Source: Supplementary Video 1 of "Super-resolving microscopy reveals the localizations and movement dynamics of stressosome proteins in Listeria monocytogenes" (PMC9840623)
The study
The authors use single-molecule microscopy in live bacteria to study where proteins of the stressosome, a large stress-sensing complex, are located and how they move.

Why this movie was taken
It documents the stressosome protein RsbR1, fused to the photoconvertible fluorescent protein mEos3.2, in a field of L. monocytogenes cells immobilised on glass under an agarose pad, at about 21 °C. The strain is not stated for this video; it is probably wild type carrying a plasmid that co-expresses the fusion with RsbS and RsbT. A 405 nm laser photoconverts mEos3.2 and a 561 nm laser excites it. Images are reconstructed from single-molecule localizations; brighter colour presumably means more localizations. Each distinct image probably sums about 5000 camera frames (about 1.4 min), inferred from the clock and another video. Single panel. Printed clock 1.4 to 36.8 min; scale bar 3000 nm.

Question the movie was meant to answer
Where in the cells is RsbR1 found, and how does its distribution behave over time?

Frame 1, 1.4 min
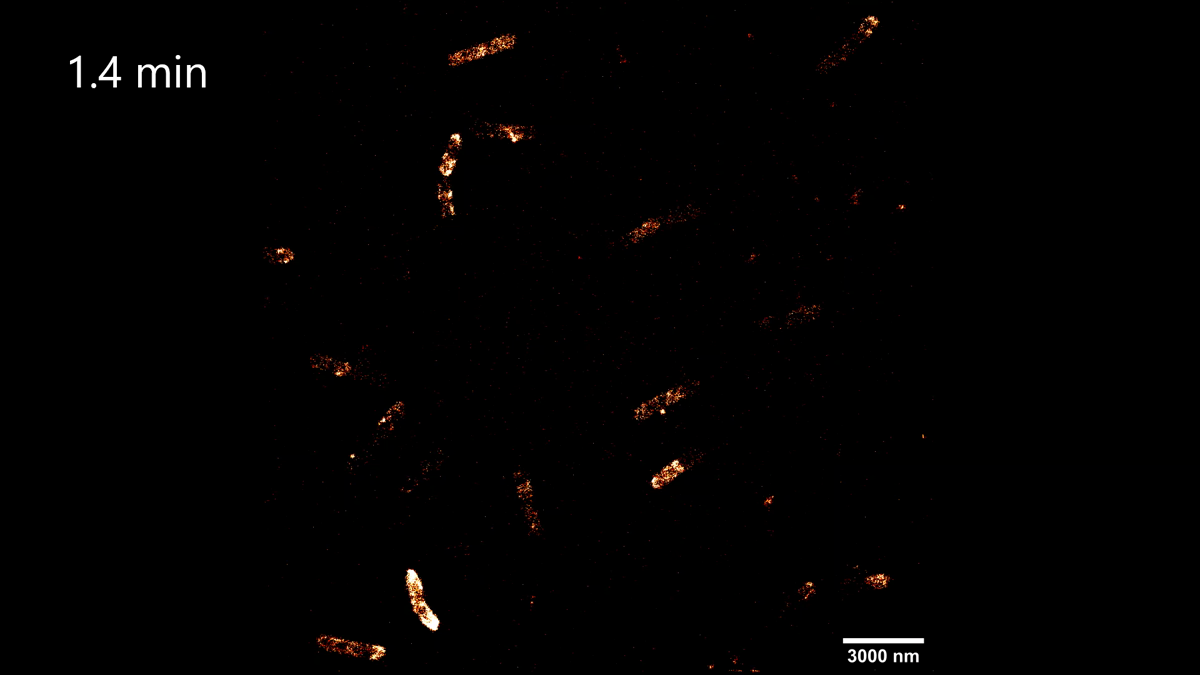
RsbR1 is a scaffold and putative sensor subunit of the stressosome, a megadalton cytoplasmic assembly in which RsbR proteins and RsbS hold the kinase RsbT. From work in Listeria and Bacillus, stress prompts RsbT to phosphorylate its scaffold and leave, switching on a phosphatase cascade that frees SigB to transcribe general stress genes. Whether the complex roams the cytoplasm or docks at the membrane, possibly through the miniprotein Prli42, is what this movie helps to test.

At this first time point, RsbR1 occupies much of the rod-shaped cells, with localizations scattered along their length as well as concentrated in dense patches. Several cells carry more RsbR1 toward one end, and the most strongly labelled cell is densest at both poles with a sparser spot in between, perhaps where the nucleoid excludes large complexes. Two rods lying end to end, probably recent sisters, both contain patches. Detected RsbR1 varies widely between cells, probably partly from plasmid expression, though uneven photoconversion or focus could contribute.

The scatter may mix free RsbR1 with moving stressosomes, and the patches may be slow or clustered complexes. Because each image probably pools over a minute of detections, and one mEos3.2 can blink repeatedly, a patch need not be one stable assembly.

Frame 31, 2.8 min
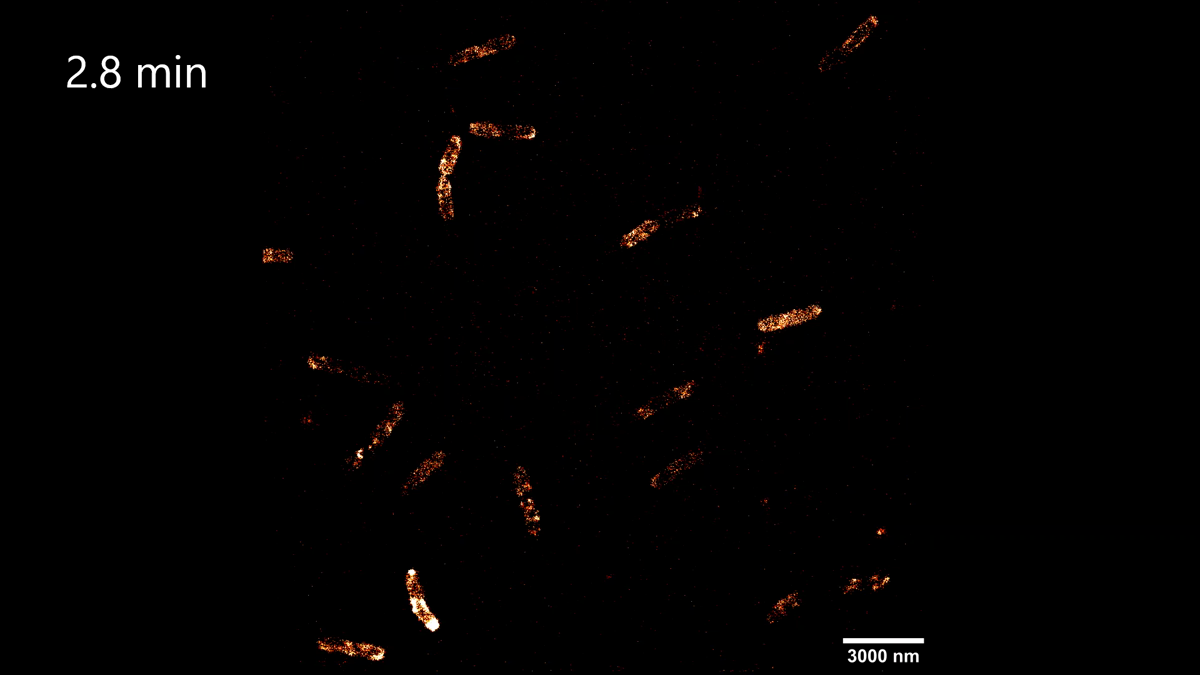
RsbR1 detections are redrawn in most cells over 1.4 min while the rods keep their position and shape, but this does not yet show that RsbR1 itself has moved. One rod that was sparsely marked is now filled from pole to pole, roughly a tenfold rise. Another that was dense in one half is now thinly labelled throughout, and a third has lost its mid-body patches and shows RsbR1 mainly toward its ends. Moving stressosomes and free RsbR1 could produce some of this. However, such swings in total detections are probably too fast for new synthesis and mEos3.2 maturation, so changing photoconversion, sampling or focus likely contributes. This weakens my earlier reading of cell-to-cell differences as expression differences, and of one-ended bias as lasting.

Some enrichment does persist: the most strongly labelled curved cell keeps dense poles, and its neighbour stays densest at the same end. One rod shows RsbR1 plainly along its edges, and across the field detections are about 1.5 times denser near the cell edge than in the core. That hints at membrane proximity or nucleoid exclusion, which this image cannot separate.

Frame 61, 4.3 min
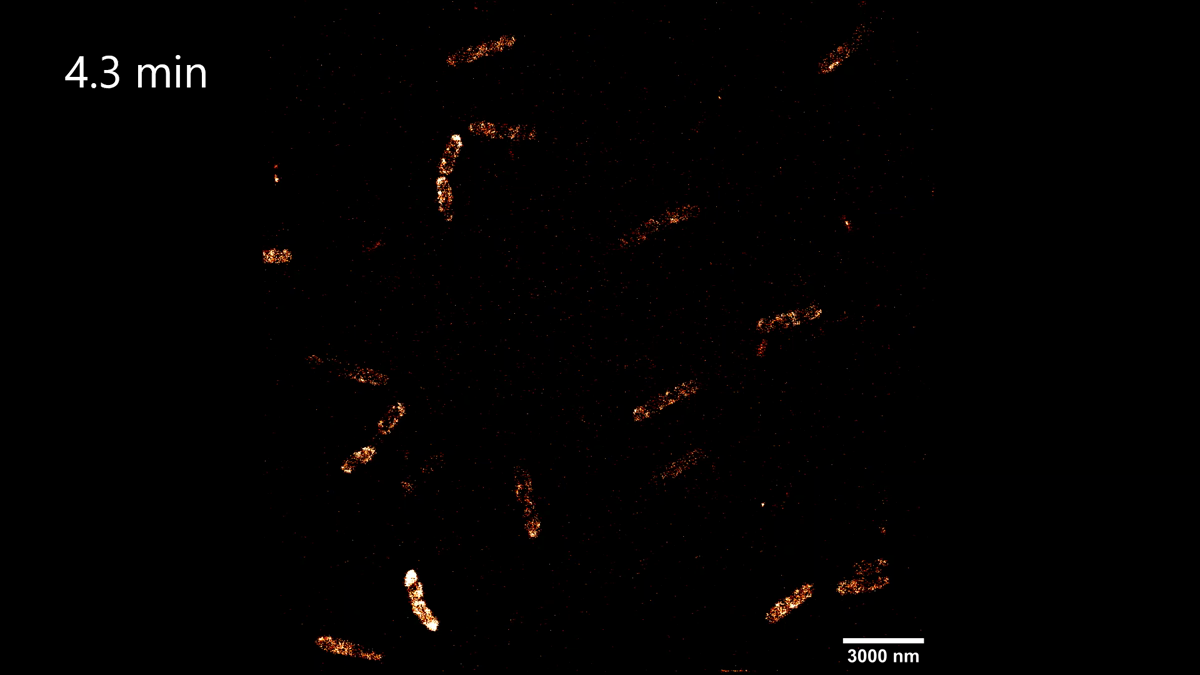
RsbR1's apparent one-ended bias flips within about 1.4 min. At least four rods now carry most of their detections at the opposite end from before, including the neighbour of the brightest cell, so my note that its enrichment persists no longer holds. Stressosomes may be shifting along some cells, but each image samples largely different mEos3.2 molecules, and a rod rocking on the glass could also bring its other end into focus. In the long rod at left the labelled part switches near mid-length, as if two joined cells were sampled in turn, which needs no transport at all. Directed transport is therefore not shown.

Total detections still swing both ways: one rod filled at 2.8 min is now patchy, a short rod has nearly vanished, and two others have gained strongly. The outlined rod has lost its outline, but another segment now shows one, and edges remain denser than cell cores across the field. The curved cell alone keeps RsbR1 dense at both poles, perhaps as larger or slower assemblies.

One apparent rod now resolves into two labelled segments separated by a gap. This may be a septum between sisters that sampling has revealed, since division itself would take far longer.

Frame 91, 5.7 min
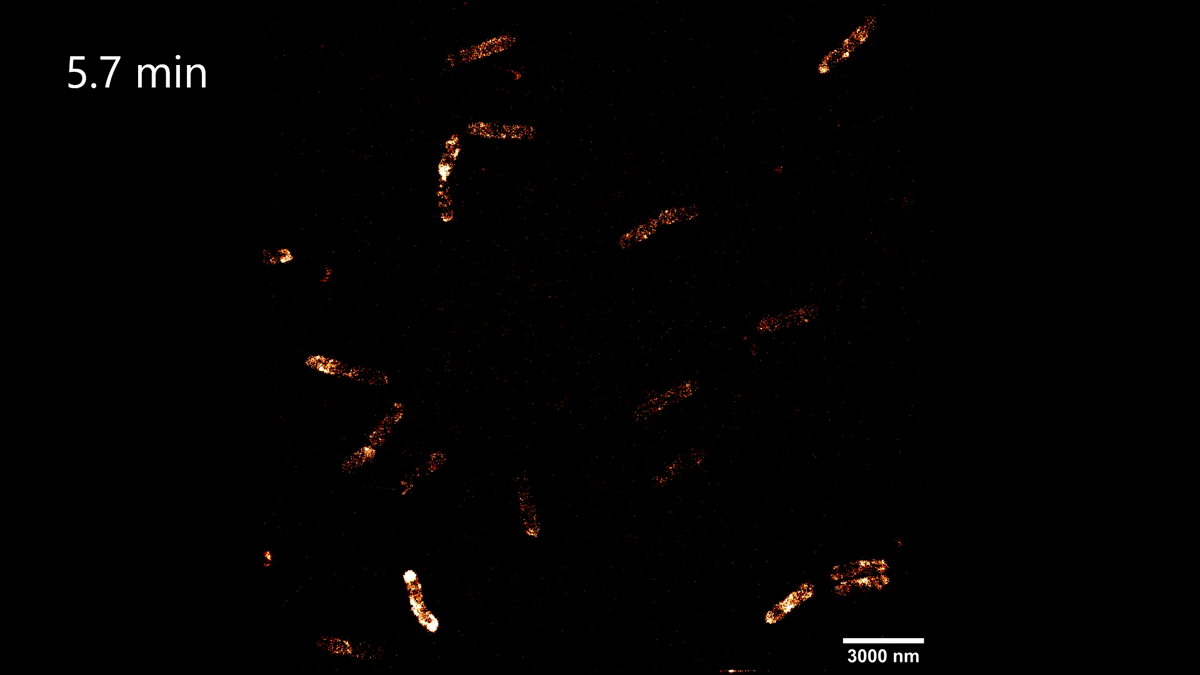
RsbR1's end-bias flips again. A rod that carried most detections at one end at 4.3 min is now densest at the other, with a thin trail of RsbR1 joining them. The end-to-end sisters keep RsbR1 concentrated near their junction, but the dense patch now appears mainly in the neighbouring sister rather than the one that held it before. Since sealed sisters should not exchange stressosomes, separate sampling or local redistribution in each cell is likelier than transfer.

The gap I suggested was a septum has narrowed from about 0.5 µm to 0.1–0.2 µm as RsbR1 is detected up to it from both sides, and a notch remains at the same place. The wider gap was therefore partly sparse sampling, but what remains has the width and fixed position expected of a septum between sisters. A second long rod already shows a similar fixed cleft at mid-length when its images so far are compared.

Two parallel labelled bands, together about twice a normal cell's width, are probably two rods side by side rather than one membrane-lined cell.

Only the curved cell has kept dense poles through all four images, consistent with slow or confined assemblies there. Detections elsewhere rise and fall without a common trend.

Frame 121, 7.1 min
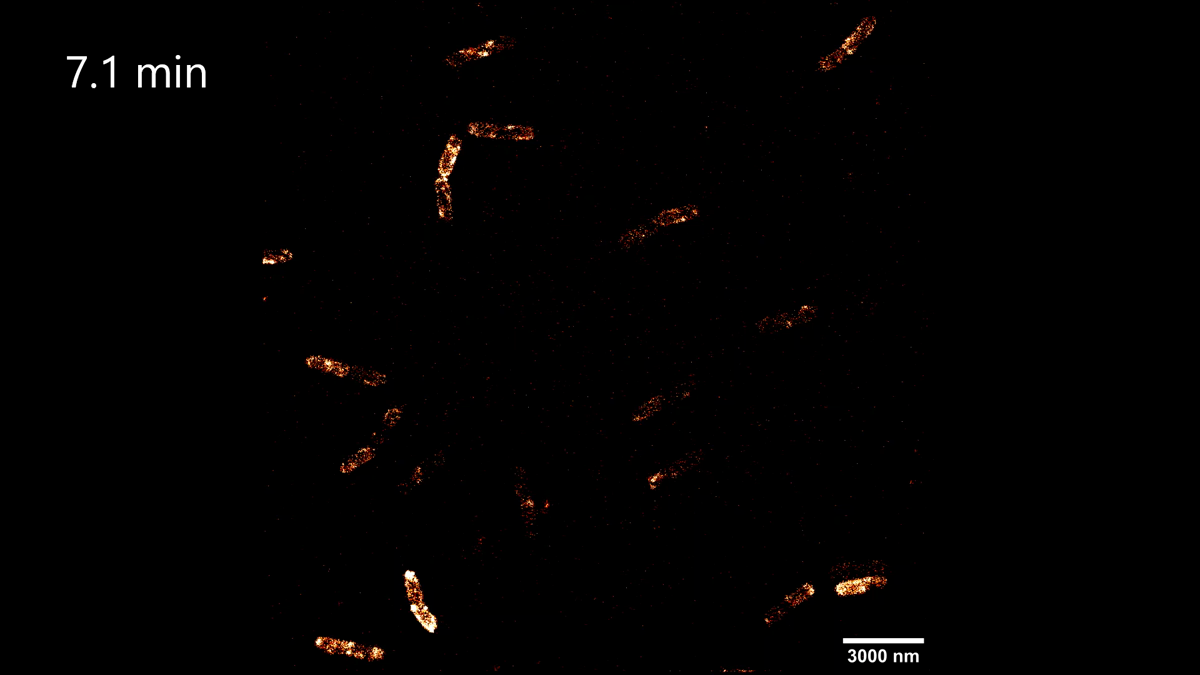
RsbR1 detections now often change by half-cells, suggesting that several of these "rods" are really two compartments. One rod about 3 µm long, almost evenly labelled at 5.7 min, shows a dense half and a sparse half that meet near mid-cell. Others show a similar mid-length change or gap, and the curved cell has a waist between its two dense-poled halves. Listeria cells are typically 1–2 µm long, so these are probably late-dividing cells or attached sisters. A septum would keep stressosomes from mixing, although separated nucleoids or a tilted rod could also produce unequal halves.

The two parallel bands behave independently, one gaining RsbR1 strongly as the other fades, which supports two neighbouring cells. In the end-to-end sisters, the large patch near the junction has broken into smaller patches and edge-weighted labelling, so it was not a lasting site. Opposite swings between adjacent cells argue against a field-wide change in photoconversion or synchronous stress-driven relocation, but local focus and sampling remain possible.

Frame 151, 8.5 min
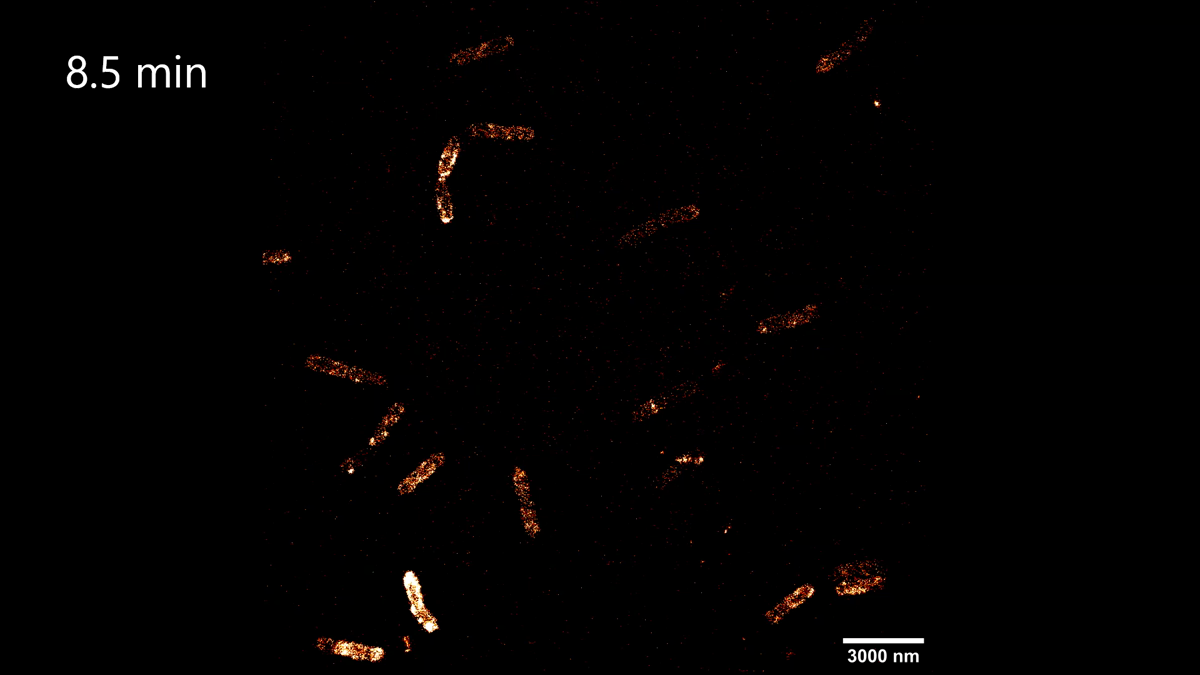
RsbR1 can evidently be found along nearly the whole cell body. Two neighbouring rods that yielded few detections at 7.1 min now show it from pole to pole and across their width, one with a sparser band near mid-length. This fits a pool of moving stressosomes and free RsbR1, although a flat projection of membrane-associated protein would also fill the outline. Across the field RsbR1 is still about 1.3 times denser near cell edges than in cores, whereas an evenly filled rod should be densest along its axis, so part of the pool probably sits near the membrane or around the nucleoid. New synthesis is unlikely to explain so fast a rise; focus or sampling probably contributes.

The 3 µm rod with unequal halves is almost even again, yet a cleft stays at its mid-length, as expected of two attached sisters whose equal labelling does not remove the septum. The two-segment rod reverses its bias about its own cleft, keeping only a small patch at its formerly dense end. The two parallel cells again change in opposite directions.

The curved cell's RsbR1 now fills one half densely rather than mainly its pole, and the waist is less distinct. Its pole remains enriched, but its assemblies are not restricted to there.

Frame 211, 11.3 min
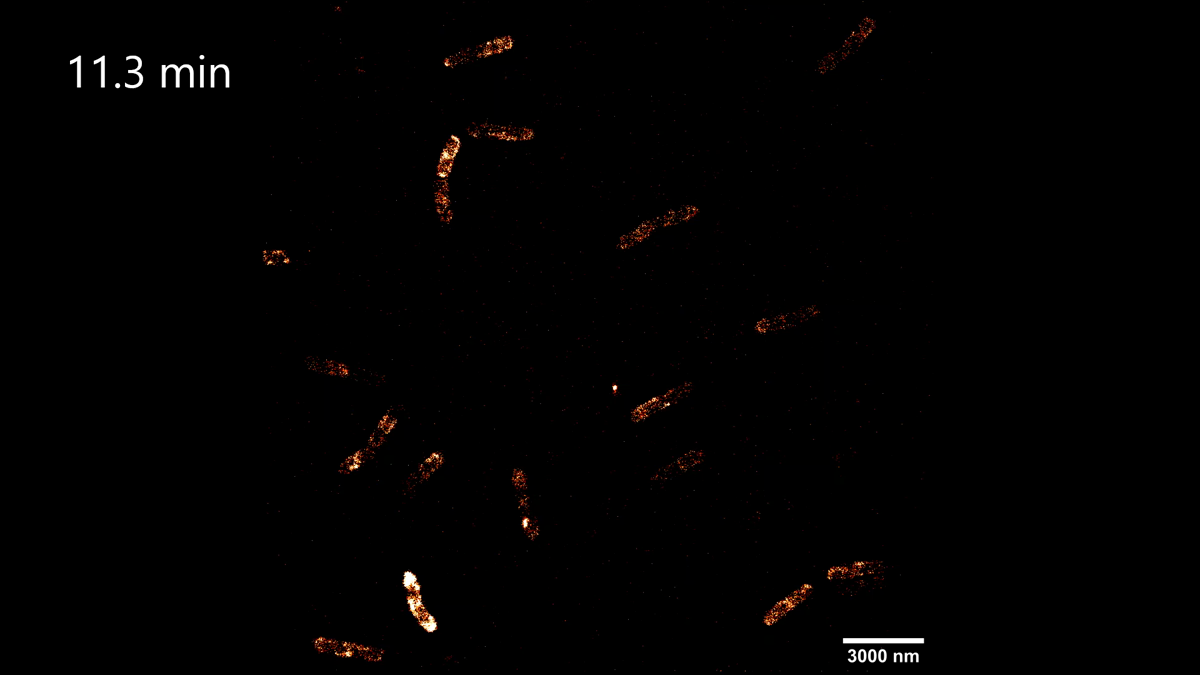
Some RsbR1 seems to stay put for a while as the rest of the map keeps changing. One rod that was evenly labelled at 8.5 min has gained a compact focus toward one pole, and that focus holds its position to within about 50 nm for two consecutive images, as expected for an immobile stressosome or cluster. A caution is that a similar spot persists outside any cell, so one immobile, repeatedly blinking mEos3.2 could look the same.

Detections in cells fell by about 30% at 9.9 min and have recovered only slightly, and the scattered detections outside cells fell even more. A change in photoconversion or detection is therefore likelier than a shared loss of RsbR1.

The curved cell again has dense poles with sparser cytoplasm and patches between. The upper end-to-end sister is also enriched toward both its ends, including the junction, so I dismissed that site too firmly at 7.1 min. Nucleoid exclusion or polar confinement could explain both.

The long rod at left loses nearly all detections from one half, and the boundary falls where its labelling switched earlier, so two attached cells are likelier than a tilt. The parallel pair briefly resolved into two bands with a dark gap, strengthening the two-cell reading, before one band faded.

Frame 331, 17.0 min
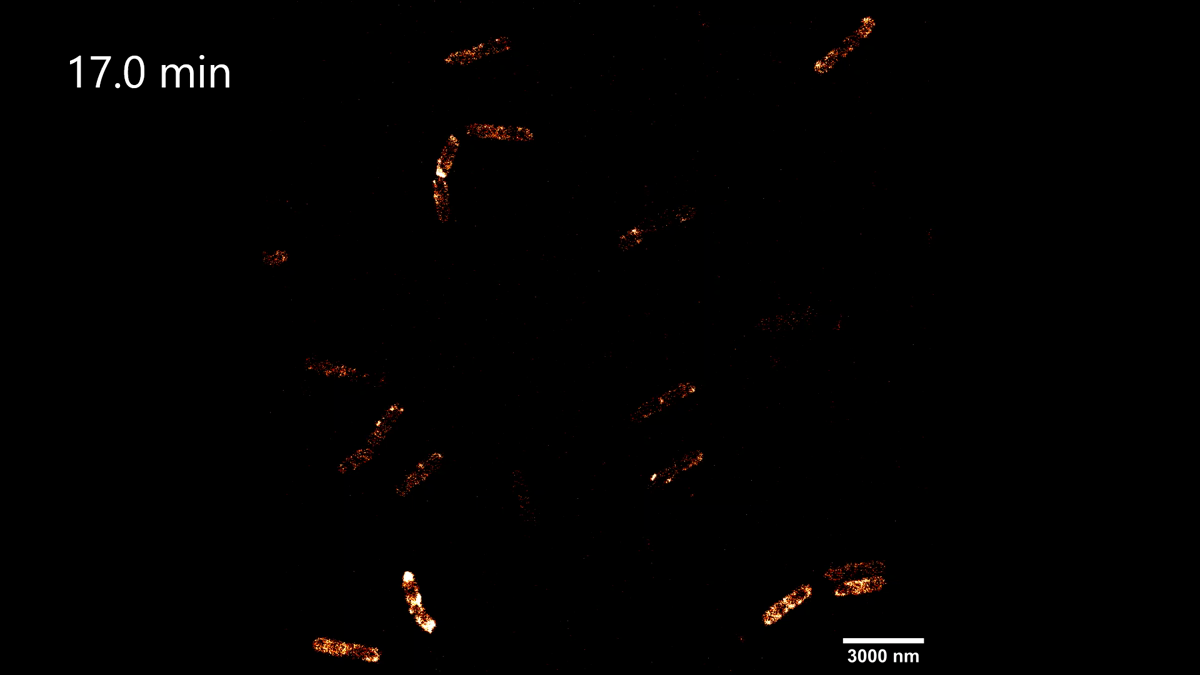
RsbR1's most durable local arrangement is polar, with a sparser cytoplasm between. The curved cell keeps dense poles throughout these 5.7 min and now also has a patch near mid-length, flanked by two sparser zones. Large stressosomes excluded from two segregated nucleoids would give this pattern, though DNA is not labelled here. In the end-to-end sisters the upper cell has been enriched beside the junction since 12.8 min, now more than threefold over its body, and the narrow dark gap seen in earlier images still separates the two, as expected for new poles on either side of a completed septum.

The compact focus I took as possibly immobile at 11.3 min was gone by the next image, and its rod has since nearly vanished, so it was at most short-lived. A similar focus now sits near another rod's pole; brief spots also appear outside cells, so it may be one blinking mEos3.2.

The parallel pair is now clearly two cells. Detections elsewhere keep fluctuating without a further shared decline, so bleaching has not yet exhausted the convertible pool.

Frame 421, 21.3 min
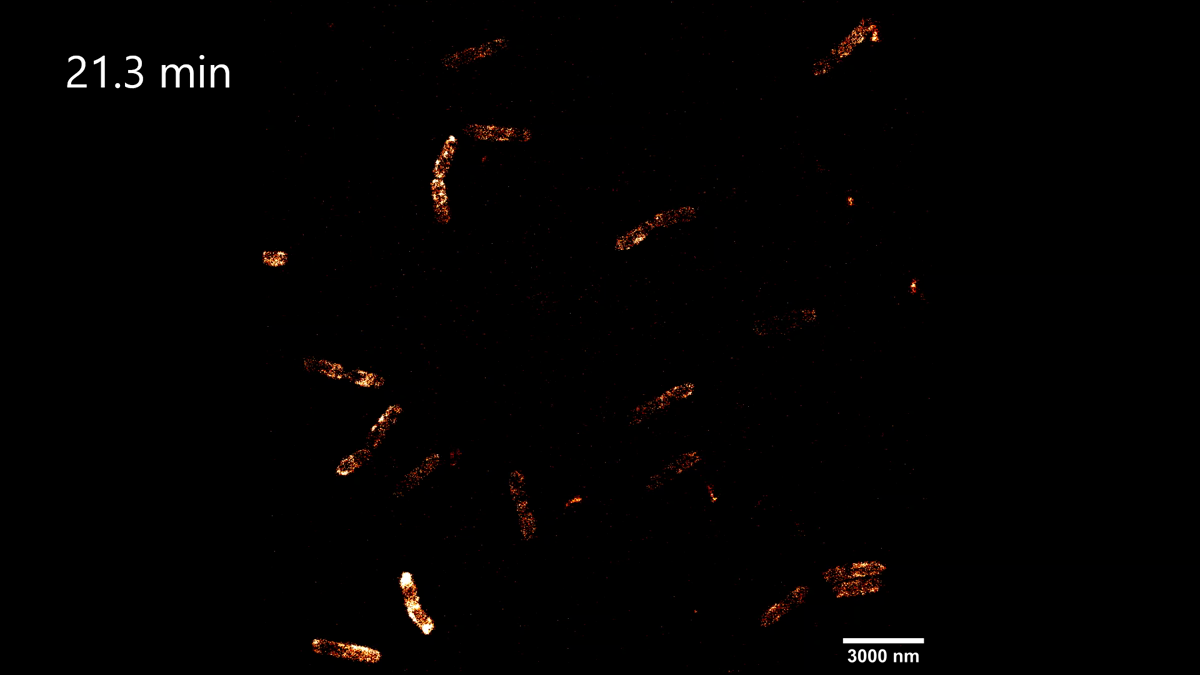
RsbR1's polar enrichment proves variable, though longer-lived in some cells than in others. In the end-to-end sisters, the dense junction patch shrinks within 1.4 min, but the upper sister stays at least 1.5 times denser there than in its body until 19.8 min. Enrichment meanwhile appears at the lower sister's outer pole and next at the upper sister's outer pole, and by 21.3 min RsbR1 is patchy along both cells. In the curved cell one pole stays dense throughout, while the other fades at 18.4 min and then recovers. Large stressosomes may pause in nucleoid-poor ends, but different molecules are sampled each time. The compact polar focus seen at 17.0 min vanished by the next image, and more short-lived spots now lie outside cells, so such foci are weak evidence for docking.

One nearly unmarked rod regains RsbR1 first in one half, then in both. The long rod at left, previously labelled mainly in one half, now shows two filled segments meeting at the narrow waist where its labelling has switched before, as expected of two attached cells. Both parallel cells are now filled, again favouring a pool spread along the cell.

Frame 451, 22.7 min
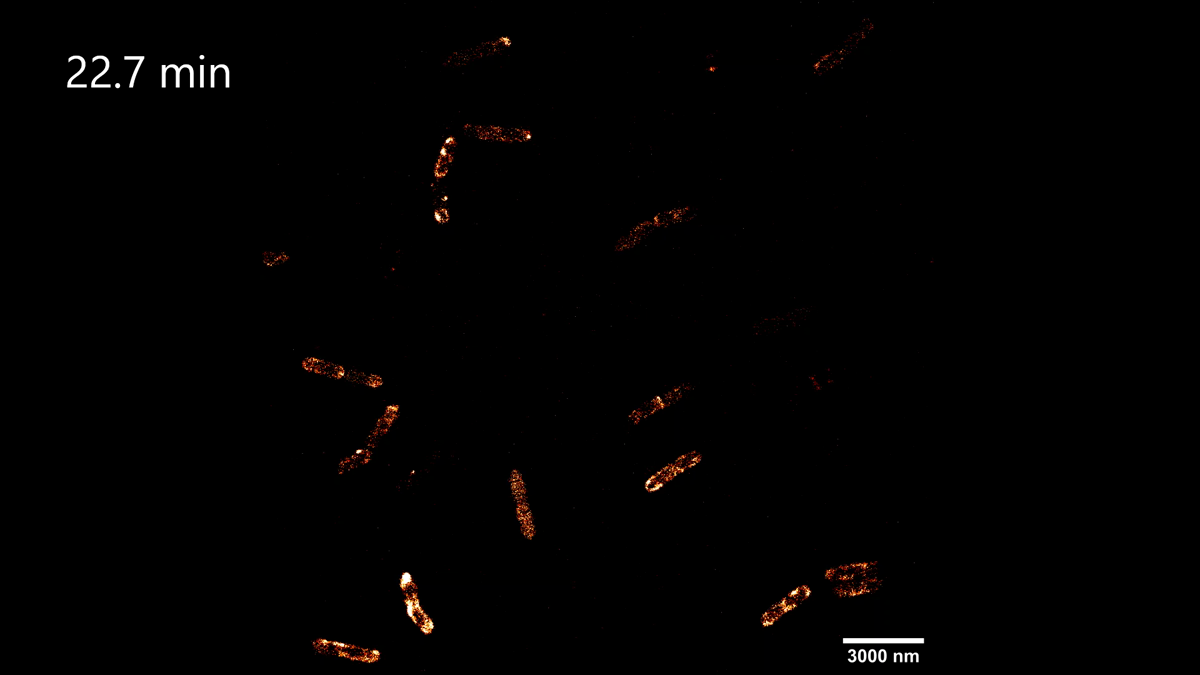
RsbR1's peripheral pattern stands out in several cells at once. One rod that was thinly labelled at 21.3 min gains strongly, and its detections trace an arc around one pole and run along both sides of a sparser interior. The lower sister has lost most detections from its body but keeps a small ring-like patch at its outer pole, and a hollow has opened in the lower half of the curved cell. This is a vivid case of a general bias: RsbR1 has been denser near edges than in cores in every image so far, here nearly twofold. Some RsbR1 is probably near the membrane, as docking would predict, though nucleoid exclusion of large stressosomes could also empty the core. The polar arc slightly favours the membrane, since DNA usually fills the pole less.

Other rods remain filled across their width, so RsbR1 is not confined to the edge. The two-segment rod now has unequal halves, with a dense spot where they meet, beside the probable septum. Compact polar spots appear in the two uppermost rods, while three other rods lose most of their detections, so sampling or focus still contributes.

